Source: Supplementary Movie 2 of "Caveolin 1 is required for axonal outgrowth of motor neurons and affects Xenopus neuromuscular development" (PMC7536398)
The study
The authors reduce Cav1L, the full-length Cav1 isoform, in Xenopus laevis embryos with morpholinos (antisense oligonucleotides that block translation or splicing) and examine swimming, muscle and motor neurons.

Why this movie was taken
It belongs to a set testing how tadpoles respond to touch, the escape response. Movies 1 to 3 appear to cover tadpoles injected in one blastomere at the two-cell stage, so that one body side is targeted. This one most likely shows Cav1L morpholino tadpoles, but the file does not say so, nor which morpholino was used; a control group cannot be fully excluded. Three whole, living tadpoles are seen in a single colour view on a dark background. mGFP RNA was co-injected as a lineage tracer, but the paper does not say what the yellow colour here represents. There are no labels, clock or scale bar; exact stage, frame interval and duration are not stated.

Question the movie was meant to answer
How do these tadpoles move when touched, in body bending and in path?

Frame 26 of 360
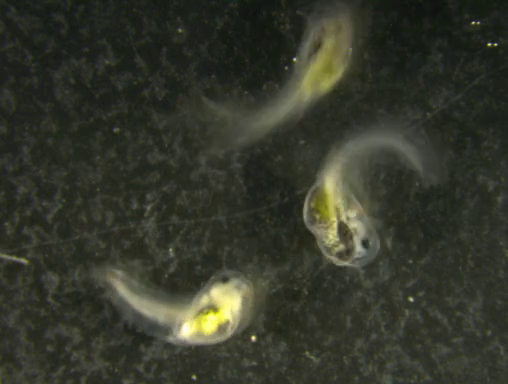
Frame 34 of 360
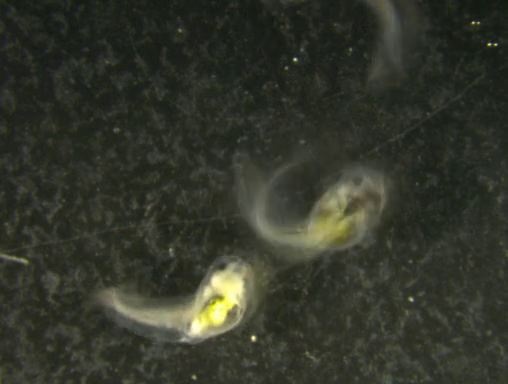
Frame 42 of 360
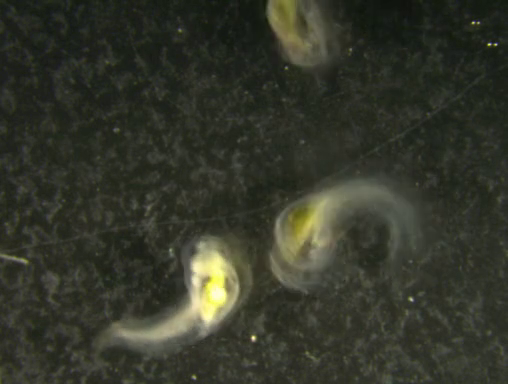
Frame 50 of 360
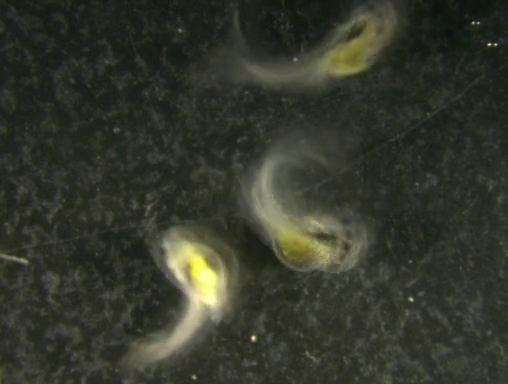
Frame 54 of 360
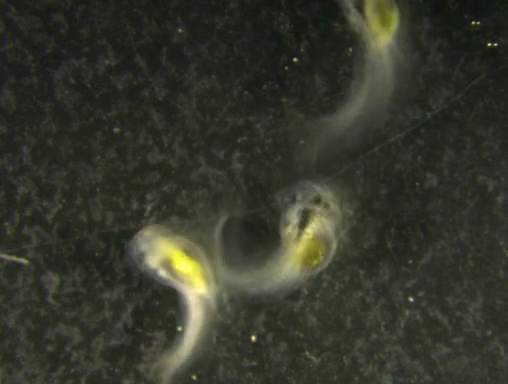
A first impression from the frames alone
The shared circling direction can be explained by a back-ward bend in animals that always lie on the same side. Seen: both animals turn only one way. Whenever the body is sharp, the pigmented back lies inside the curve and the gut outside (upper near 144-185, 267-288 and 360; middle near 101, 165 and 185-360). In these views the right flank is uppermost, and neither animal is seen rolled fully onto the other side. Known: young Xenopus tadpoles often rest on their sides. Inference: a dorsally bent animal swimming on its side must circle, and the side it lies on sets the direction. The one-sided feature may then be roll or side choice, with no need for a weak outer flank. One-sided injection could bias buoyancy, balance-organ drive or muscle twist, but three animals turning the same way could also be chance.

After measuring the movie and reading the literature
Circling tadpoles lean over, back facing inward
Four of five circling tadpoles in two movies leaned onto one side with the back facing into the curve, but one circled near upright and one kept turning the same way as it rolled upright, so lying on one side is not needed for circling, although a back-ward bend may tighten it.

The test that would decide this, turning one animal onto its other flank, happens in none of the five movies. Injected side is also unlabelled. What follows is limited to five circling tadpoles in two movies, plus the lower animal here, whose flank could not be scored.

In this movie three of three tadpoles turn counter-clockwise. The middle one makes 6.8 turns by body axis, 127 of 135 steps in the same sense; the lower one rests on eye judgement, since its automated track disagrees where animals overlap. In sharp frames both scorable animals show the right flank, back inside, gut outside. The middle one stays strongly bent toward its back at rest. In mid-swim, however, it is seen from a dorso-lateral angle with both eyes in view, so it leans rather than lies, and its bend is partly leftward.

The sister movie MOESM2 gives evidence both ways. For the roll idea: two leaning circlers there also have the back inside, and one is a mirror image, left flank up and clockwise. That makes four of four leaning animals in which the flank predicts direction. Against it: one circler is near upright and turns at about the radius of the leaning upper animal here (36-45 against 44-46 px), and one animal goes on turning left as it rolls from right flank up to back up (+0.34 turn, 20 of 24 steps). Each is a single case, but together they show that lying on one side is not required.

The best reading is a sideways imbalance that sets direction, with a lean and a back-ward bend added, most strongly in the middle animal. Cause is inferred. In three of four leaning circlers the outer eye is poorly formed, and Fig 1B shows such an eye on the injected side of a splice morphant. That fits the authors' weak outer flank; the fourth animal does not fit.

The paper reports circling and credits paralysis of the injected side. Fig 1B also pictures a tadpole with its tail curved toward the back, without comment. The swimming plots in Figs 4 and 7 score severity only. Side-lying, curvature and circling are known together in manganese-treated zebrafish, and circling with a deflected tail in midbrain-lesioned Xenopus. What is left is a small, unreported pairing of lean with turn direction: a caution about scoring from one view, not a mechanism.

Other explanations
(a) First reader: back-ward flexure plus the flank lain on sets direction, no weak flank needed. About 12% as the general cause. For: 4 of 4 leaning circlers fit, in both senses; lasting bend at rest; Fig 1B splice-morphant also has an upward-curved tail. Against: 1 near-upright circler at similar radius; 1 roll event without a change of turn; dorso-lateral views in mid-swim. It may still supply the larger part of the curve in the middle animal (about 30%), which pivots with the gut 5-9 px from its centre. 
(b) Sideways paralysis alone in an upright body: about 8%. For: 1 near-upright circler. Against: 4 of 5 circlers lean, with back inside. 
(c) One-sided balance-organ or brain deficit giving roll and turn: about 10%. For: lean and turn go together; labyrinth loss (PMC3741378) and midbrain lesion (PMC9810627) make Xenopus circle. Against: untested here; the paper finds motor-axon and muscle defects. 
Separate from cause: the shared direction of all three main-movie animals may be chance or same-side injection; MOESM2 has both senses.

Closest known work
PMC7536398 (source; passages opened): same circling, explained by injected-side paralysis; a back-ward curved morphant is pictured in Fig 1B but not linked to circling. 
PMC4213728 (passages opened; nearest): manganese-treated zebrafish larvae float on their sides, have a curved spine and swim in circles. Same trio; differs in species and cause (circling attributed to long motor bursts, side posture to hair-cell loss). What is left: the pairing of flank-up with turn direction in one-sided morphants, 4 of 4 leaning animals. 
PMC9810627 (passages opened): midbrain-lesioned hatchling Xenopus circle with a lasting tail deflection; flank-up against direction not reported in the passages read. 
PMC3741378 (passages opened): one-sided labyrinth loss in Xenopus gives rolling and circling; different cause, measured in juvenile frogs. 
PMC10006170 (abstract only): larval zebrafish use a slight body bend to correct roll.

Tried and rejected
A single circle fit to the whole middle track failed because its centre drifts. Short circle fits to the middle animal (0.36 and 0.48 turn) and to MOESM2 upper left frames 118-152 (-0.17 turn, the wrong sign) disagreed with the visible heading; a body-axis measure run afterwards gave +6.82 and +0.34, matching what is seen. The body-axis measure fails when animals touch: main lower -0.30 against counter-clockwise by eye; MOESM2 second circler -1.90 (28 of 42 steps clockwise) against -0.98 by path for frames 118-175; the sign agrees, the size does not. The yellow colour cannot mark the injected side: it lies over the gut in every movie.

